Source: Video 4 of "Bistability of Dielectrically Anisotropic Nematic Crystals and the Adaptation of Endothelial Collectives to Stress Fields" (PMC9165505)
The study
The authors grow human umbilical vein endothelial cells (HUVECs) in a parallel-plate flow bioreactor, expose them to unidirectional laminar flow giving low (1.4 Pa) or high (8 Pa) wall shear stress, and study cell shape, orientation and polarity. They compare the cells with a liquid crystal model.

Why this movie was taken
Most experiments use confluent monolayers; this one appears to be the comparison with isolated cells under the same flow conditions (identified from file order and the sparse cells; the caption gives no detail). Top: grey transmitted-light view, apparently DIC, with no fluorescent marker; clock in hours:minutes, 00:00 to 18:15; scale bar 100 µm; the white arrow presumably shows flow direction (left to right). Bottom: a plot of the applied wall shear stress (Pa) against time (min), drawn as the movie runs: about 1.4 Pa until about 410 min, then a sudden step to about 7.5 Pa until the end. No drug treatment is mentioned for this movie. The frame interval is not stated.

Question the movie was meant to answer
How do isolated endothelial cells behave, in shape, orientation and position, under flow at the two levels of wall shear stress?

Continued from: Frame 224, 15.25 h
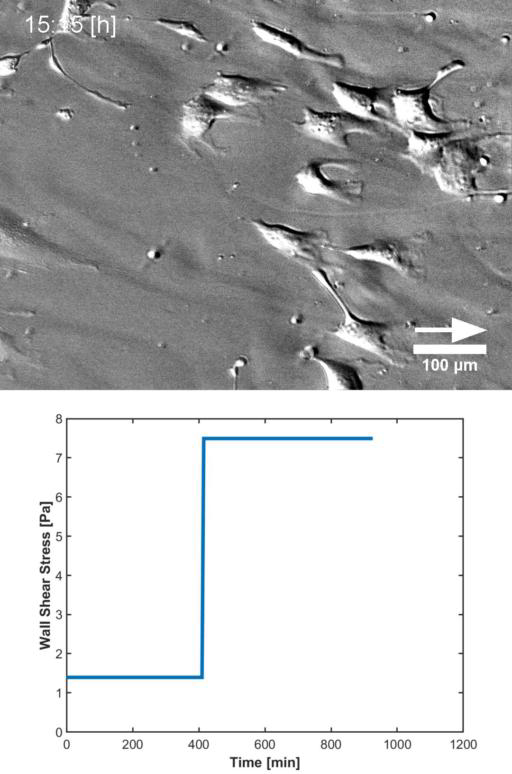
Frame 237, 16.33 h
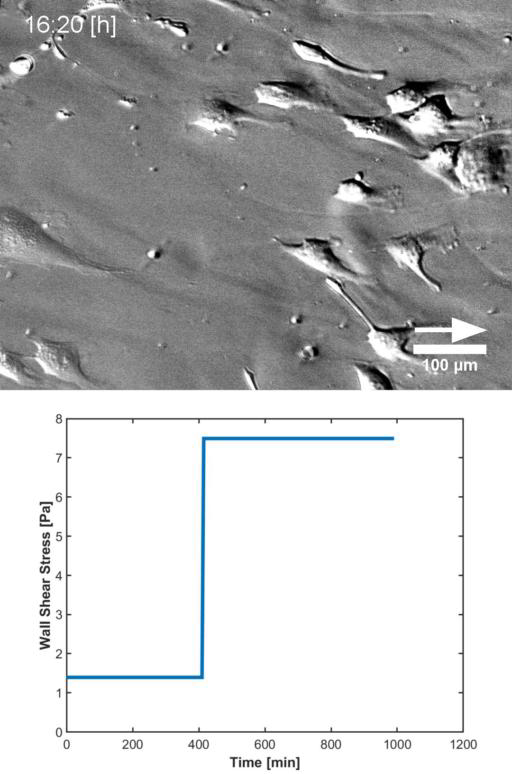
The endothelial cells are choosing between competing fronts at about 7.5 Pa. The two-armed cell above the spindle pair keeps both arms until about 15.6 h, then withdraws one into a small knob by 16.33 h, advancing roughly 50 µm behind the surviving lamella. Cell tension probably pulls in the weaker-attached arm, since both pointed downstream. The vacuolated cell beside it likewise resolves two downstream processes into one oblique body, moves about 70 µm and touches the cell ahead.

The cell I described as nearer the flow reverses that gain: it sends out a steep process and becomes triangular, with concave edges between its adhesions. Orientation under high shear is therefore reversible.

The blunt strand at the upper cluster shortens and is pulled in by 16.17 h, which favours a neighbour's process over an abandoned remnant. Far upstream, a long curved process disappears except near its base, apparently leaving a fragment at its former tip, while a nearby cell rounds, possibly for mitosis or before detachment. It is still attached.

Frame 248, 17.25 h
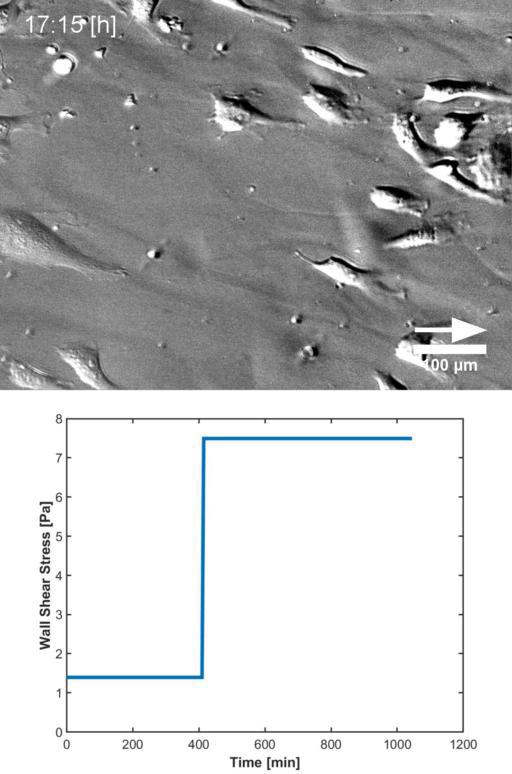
The cells are settling competition between adhesions in opposite ways at about 7.5 Pa: weak fronts are withdrawn gradually, whereas a loaded rear fails abruptly. The triangular cell draws in its steep process by 16.67 h and becomes a slim spindle within about 20° of the flow, strengthening the case that orientation is reversible. The lowest spindle keeps its straight, oblique tail of roughly 95 µm until 17.00 h, then loses it within five minutes, probably as the rear adhesion yields.

In the upper-right cluster, one cell becomes a long spindle nearly along the flow, while its neighbour pulls free and rounds by 17.25 h. Mitosis or impending detachment could explain this. The vacuolated cell beside it curves into a crescent with a concave edge, probably bridged by contractile actin.

The far-upstream round cell slides about 55 µm, fastest after 16.92 h and without a visible lamella, as the earlier sphere did before it was lost. The broad cell upstream hardly moves, so exposure alone does not set migration.

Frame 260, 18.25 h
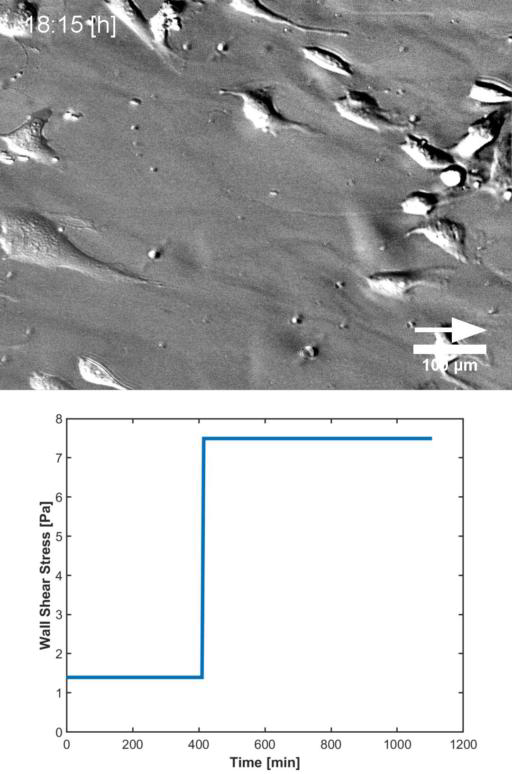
The cells end the movie still remodelling their adhesions at about 7.5 Pa, and rounding proves to have different outcomes. The far-upstream sphere is gone by 17.33 h together with small fragments beside it, a further probable detachment, whereas the upper-right cell that had rounded respreads into a steep spindle by 17.92 h without visible division, so its contraction was reversible. An oblique spindle just below the crescent instead loses its downstream process and becomes a sphere by 17.75 h, but stays attached. The long spindle above them keeps lying nearly along the flow as it leaves the field. The crescent loses its upstream arm only in the last five minutes, probably when that adhesion yields.

The rear spindle of the former pair withdraws its trailing process, forks at the front, then largely retracts the oblique arm. It advances roughly 65 µm and turns nearly along the flow, while the slim spindle above fans out obliquely again.

Isolated cells thus crawl mostly downstream and often elongate under high shear, but do not reach stable shared alignment within 11.5 h. Missing neighbours may explain this, though elapsed time and the single low-to-high sequence prevent isolating the effect of shear.

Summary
Isolated HUVECs grip the substrate through adhesions, push out lamellae and pull up their rears. Shear adds drag and probably biases where fronts form and which adhesions fail. At 0.00 h the cells were spread with mixed orientations, and ten minutes at 1.4 Pa changed little. By 2.5 h they were crawling, mostly downstream and in bursts, the fastest at about 50 µm per hour or more, and one divided at about 5.2–5.5 h. By 6.75 h many tapered obliquely to the flow. The step to about 7.5 Pa just before 6.83 h removed no cell in view, but recording was probably interrupted there for around half an hour, so the first response is not shown. Over the next half hour or more, cells narrowed into raised spindles, probably through actomyosin contraction. From about 9 h, cells advanced faster than their rears released, drawing out tails up to about 200 µm long that slipped, recoiled or failed in steps. From 10 h, several cells shortened or rounded and then vanished, probably detached. Survivors kept migrating and changing shape until 18.25 h.

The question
The movie answers this partly. Position is clearest: cells move mostly downstream at both levels (2.5–6.75 h and 8–18.25 h), and attached debris that stays put rules out stage drift. Moving cell regions typically travel about 35 µm per hour at 1.4 Pa and 50–55 µm per hour after 8 h. In other work, sparse HUVECs migrated with the flow at 0.8 but not at 0.4 Pa (PMC4552445), so a flow effect is plausible. Shape changes after the step: broad cells become narrow, tailed spindles (8.08 and 10.17 h), but many later shorten, fork or round. Orientation does not settle along the flow: many cells lie oblique at 6.75, 10.17 and 14.25 h, and at 18.25 h directions are still mixed, with individual alignment reversible. In the same study's confluent layers, many cells lengthen along or obliquely to the flow at 1.4 Pa and turn across it at 8 Pa; the isolated cells show no such collective crosswise turn. Here there is no static control and one low-to-high sequence, so the movie cannot separate shear level from elapsed time or prove that missing neighbours prevent alignment.

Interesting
1. Many cells tilt the same way, off the flow axis (6.75–14.25 h), and their average travel is tilted about 15° to the same side. Faint fixed streaks on the substrate run in a similar direction, so surface texture is a strong candidate, beside neighbour contacts, a slightly misaligned arrow or intrinsic chirality, which HUVECs show on micropatterns (PMC9729015). The tilt is fairly clear, its cause very uncertain. Reversing the flow, rotating the substrate, and measuring angles with and without flow would separate these.

2. Rear adhesions seem to limit migration under high shear: tails stretch, slip, then recoil, as in the central spindle (9.25–13.5 h). I am confident of the tethering, less of the mechanism. Paxillin imaging with ROCK, calpain or FAK inhibition would test whether contractility or adhesion turnover sets release.

3. Cells are lost hours after the step, usually after rounding or shortening, yet one rounded cell respread (by 17.92 h). Loss may therefore depend on weakened adhesion rather than shear alone. I am fairly sure of the sequence, unsure whether mitosis, contraction or death starts it. Histone and caspase reporters, with a static control, would distinguish these.

